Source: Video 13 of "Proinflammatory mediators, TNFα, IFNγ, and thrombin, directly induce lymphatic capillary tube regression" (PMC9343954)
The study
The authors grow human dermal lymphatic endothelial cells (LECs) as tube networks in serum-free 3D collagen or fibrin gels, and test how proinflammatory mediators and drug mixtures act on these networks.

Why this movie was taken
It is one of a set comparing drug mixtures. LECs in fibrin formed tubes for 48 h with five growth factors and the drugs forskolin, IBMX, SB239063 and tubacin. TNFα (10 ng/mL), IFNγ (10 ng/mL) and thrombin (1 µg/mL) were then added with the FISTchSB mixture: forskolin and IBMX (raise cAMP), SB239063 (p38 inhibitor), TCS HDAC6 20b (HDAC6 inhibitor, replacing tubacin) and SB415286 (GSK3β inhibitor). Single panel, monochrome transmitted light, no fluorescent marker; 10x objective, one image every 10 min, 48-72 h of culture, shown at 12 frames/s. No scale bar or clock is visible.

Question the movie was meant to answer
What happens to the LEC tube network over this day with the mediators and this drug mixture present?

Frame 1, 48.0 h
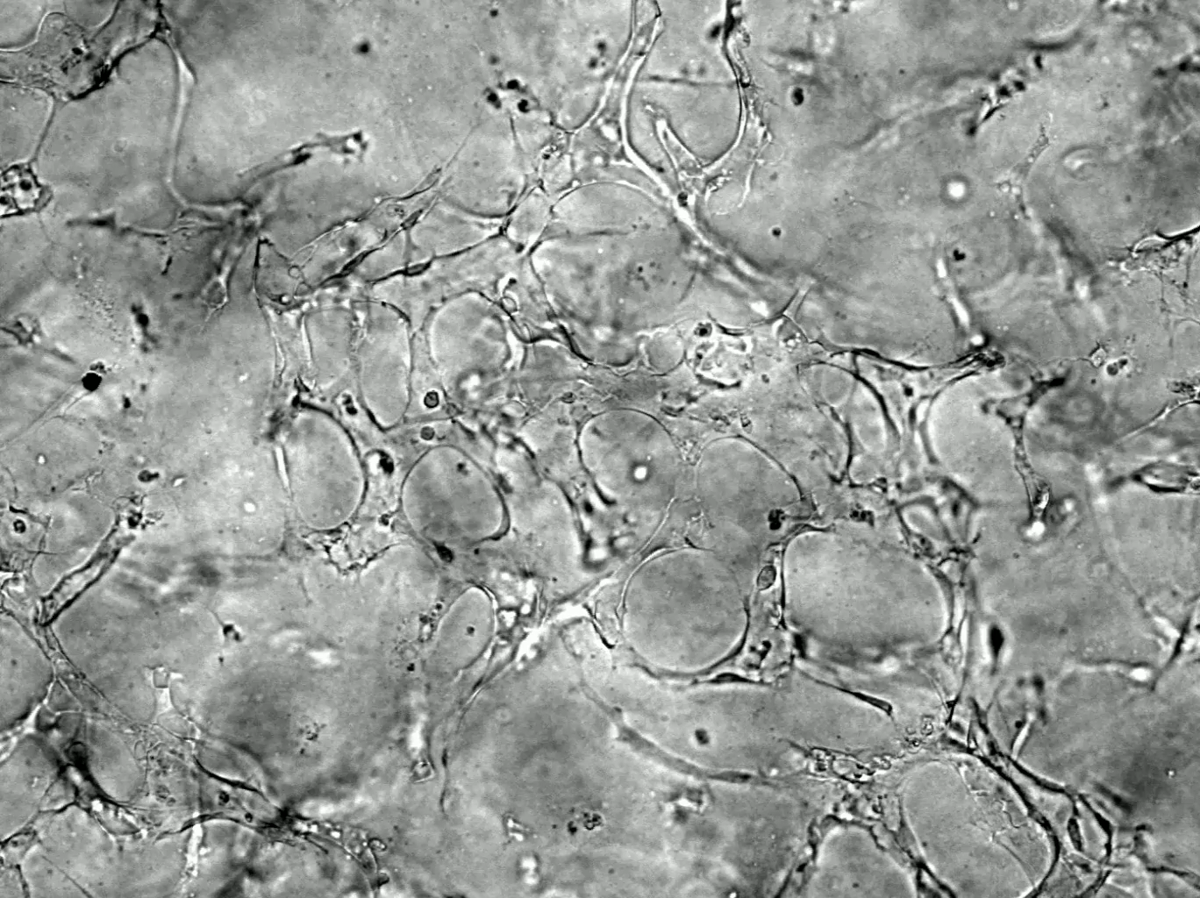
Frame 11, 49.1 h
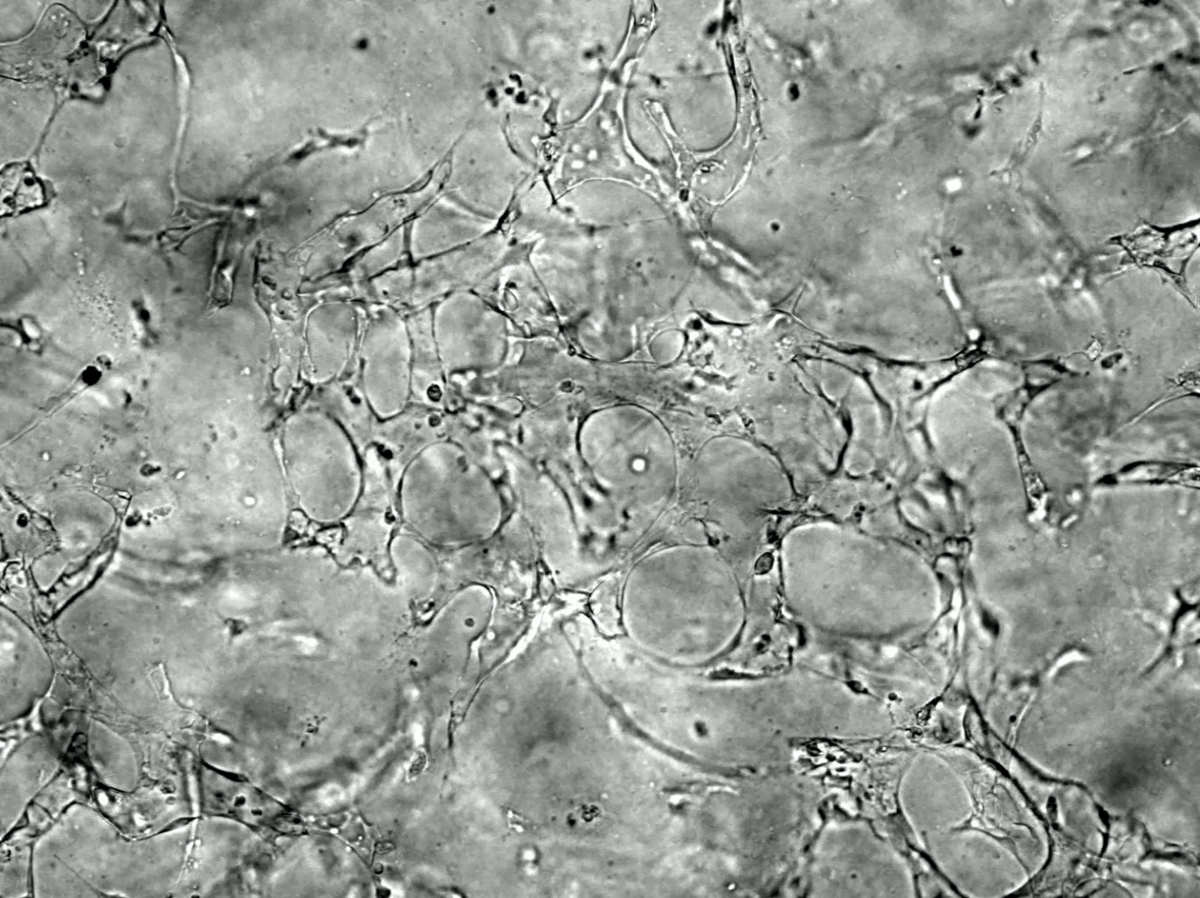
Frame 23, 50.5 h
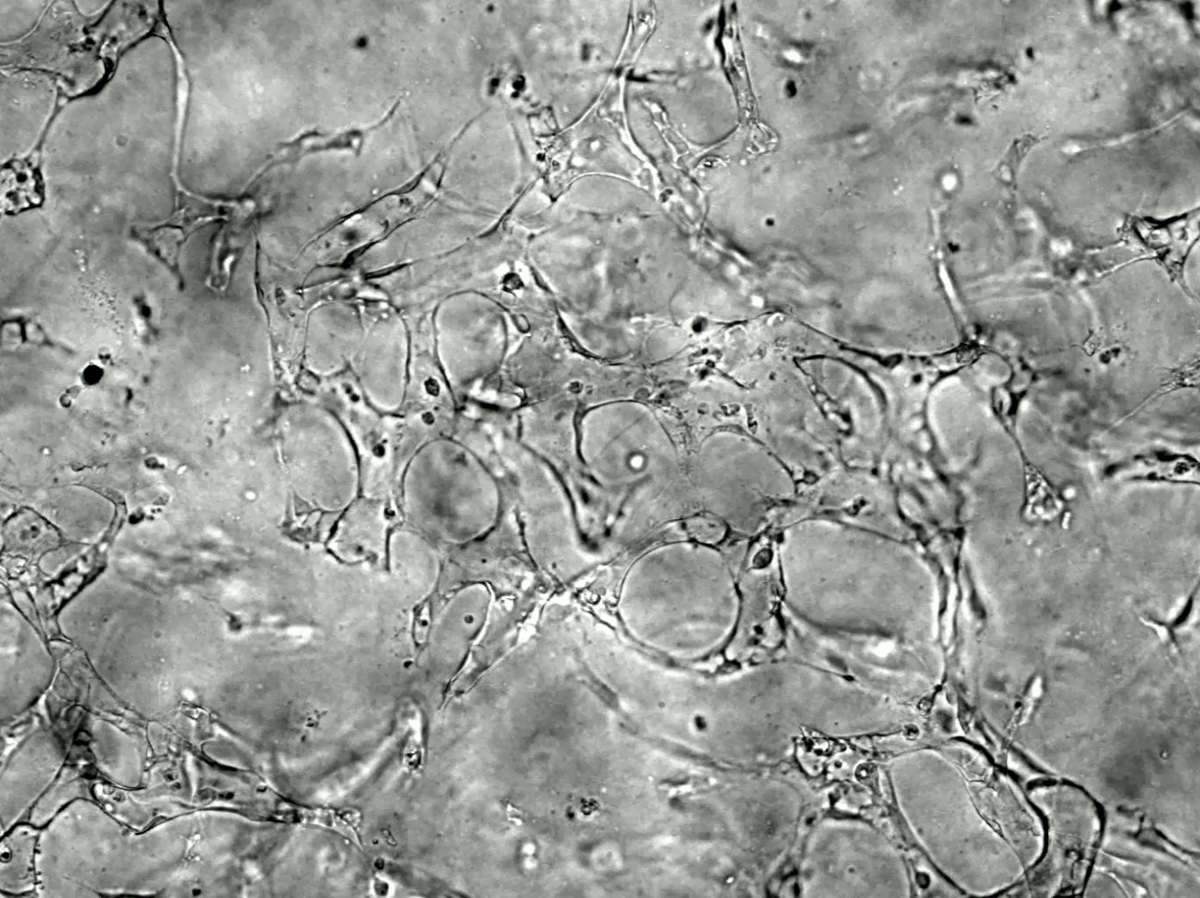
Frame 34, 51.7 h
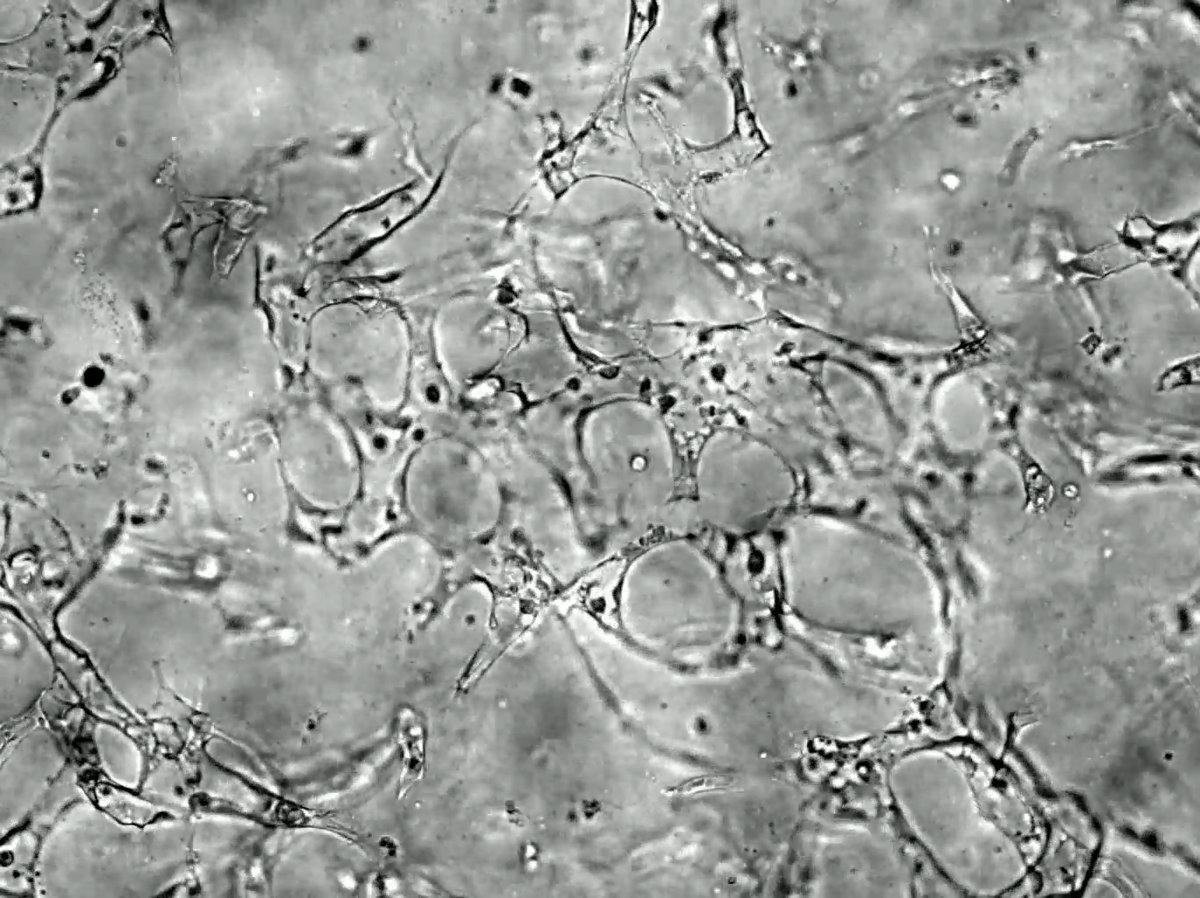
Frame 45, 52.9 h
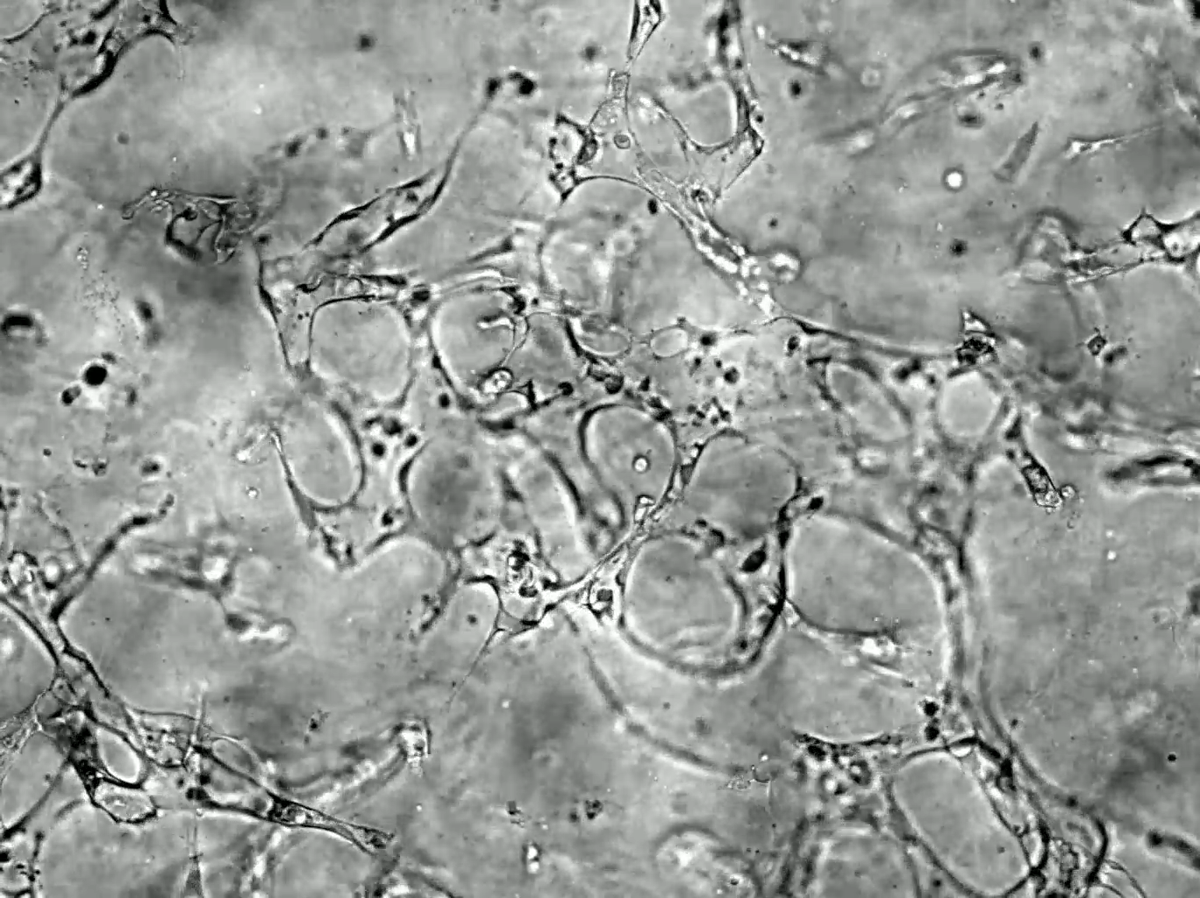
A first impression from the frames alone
A sphere enclosed in an oval stays put for the whole day, which argues that this oval is matrix and not a fluid lumen. The sphere keeps nearly the same place from 48 to 72 h while the walls around it thin, open, thicken and rejoin, and the far-left dark body is also static. An object free in a fluid-filled lumen should jiggle, settle or be swept about as the walls move. Staying fixed is what embedding in fibrin would give. The notes left open whether the ovals are fibrin islands or lumens, and this is internal evidence on that point. If it is right, the cells and lumens lie between the ovals, and merging ovals means losing tube segments rather than widening tubes. The sphere also switches between bright and ring-like (for example near 59.2 and 64.4 h), so it can serve as a focus gauge for the uncertain events.

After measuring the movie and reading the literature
A trapped speck suggests the oval is gel
A cell-sized speck inside one oval of a lymphatic cell network moves only a few pixels in a day, much like nearby gel, and in sister movies two ovals are seen forming around specks in gel and one opens into gel, so these clear ovals look like gel between tubes and not the hollow insides of tubes.

No matrix label, tracer or depth scan exists here, so whether an oval holds fibrin cannot be tested directly. What can be tested is whether specks inside ovals move with the gel, and whether such ovals are seen to arise from gel or open into it.

In these cultures lymphatic cells start scattered in fibrin and build tubes, leaving clear ovals bounded by cells. In the main movie one sphere sits in an oval. Its position relative to a dark body in open gel changes by only 1.3 and 0.6 px in a day, but by 9.2 px in x relative to another sphere, so the gel deforms unevenly. Over 3 h it moves 3.4 px RMS, within the range of 39 open-gel points (1.3-3.7) and well below 23 wall or cell points (median 14.4). Six points in ovals have a median of 4.2, and 4 of 6 exceed every open-gel point, which speaks against simple immobility; gel near pulling cells may explain it, but this is untested. A free sphere should wander 6.5-14 px every 10 min, against 0.6 px measured. A bounding septum vanishes without shifting it much.

Sister movies give the better evidence. In Video 3, 2 of 2 ovals followed close around specks that were there first. Automated tracking supports one (7.5 px at most) and gives conflicting tracks for the other, where the frames show the dot staying put. In Video 12 an oval opens into gel; re-measured from the first frame, its sphere follows the field within 7 px, while debris in the cell-bounded band rearranges. In Video 10 the oval flattens, but its sphere drifts 15 and 7 px against the field, so it shows slow dragging at most. Video 15 was not measured.

So 5 ovals were examined, 3 with direct evidence of formation around, or opening into, gel. For these, and probably (88%) for the main oval, the interior is gel between tubes. By inference, merging ovals there mean a tube segment was lost or left the plane, not that a lumen widened. The cause of septum loss and the identity of the sphere are untested. Adhesion and a different depth remain possible for the main sphere.

The arrangement is ordinary. The paper's CD31 images show tubes around unlabelled gaps, its fibrin figures show the same clear ovals, and the nearest paper opened, PMC9441561, describes tubes inside tunnels cut through matrix. Only the use of trapped debris as a marker is left, and it is a reading aid.

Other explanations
1. Sphere stuck to a wall or membrane inside a fluid lumen. Could explain the main movie alone. Against: neighbouring walls shift or vanish without carrying it; the Video 3 and 12 ovals form around or open into gel, but those are other ovals. About 5%.
2. Sphere above or below the network, merely projected into the oval. Its sharpness follows the whole frame (r=0.80), suggesting but not proving similar depth; no z-stack can settle it. About 6%.
3. Viscous lumen content or a sphere settled on a lumen floor. Needs over 100 times water viscosity or adhesion. About 1%.
4. Dust or stabilisation artefact. It defocuses and shares drift with sample particles, and differential motion was measured. Under 1%.

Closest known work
Nearest: PMC9441561 (passages read), a review on this assay family: tubes lie in matrix-free 'vascular guidance tunnels' cut by MT1-MMP through 3D matrix. Same: cells and lumens occupy cleared space, so uncleared matrix lies between. Differs: pericyte focus, no trapped-speck test in the passages read. Left as new: only the use of chance debris in these movies as a marker.
PMC8669669 (passages read), chick CAM: capillary meshes enclose tissue islands and pillars are eliminated. Same geometry; differs in being perfused and in vivo.
PMC7360583 (passages read): 'mesh' is the area enclosed by segments. Same idea of enclosed areas; Matrigel and HUVEC.
PMC3545843 and PMC3100350 (openings only): reading a medium from embedded particles, the latter in fibrin.
PMC9343954 (source, read by keyword).

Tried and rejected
Scripts in checks returned no output. Raw position as proof of stillness: rejected (stabilisation, drift). First Video 12 figure of 1.7 px RMS: covers only the time after about frame 37, replaced by a check. Debris tracks in a check may swap templates. Video 3 dot tracks disagree by search radius; the frames were used instead. Video 10 as evidence of stillness: rejected. Its earlier 3.4 px RMS lay under the field median of 4.7 but above the 25th percentile of 1.9. The calm-speck reference in a check is itself broad (median residual 7-17 px), so ranks are rough. Refractile reference sphere as focus gauge: near-saturated. Open-gel net motion came out NaN. Video 3 stores 150 distinct images, so lags there are not true hours. Whether the paper's 'lumen area' outlined tubes or ovals cannot be decided.

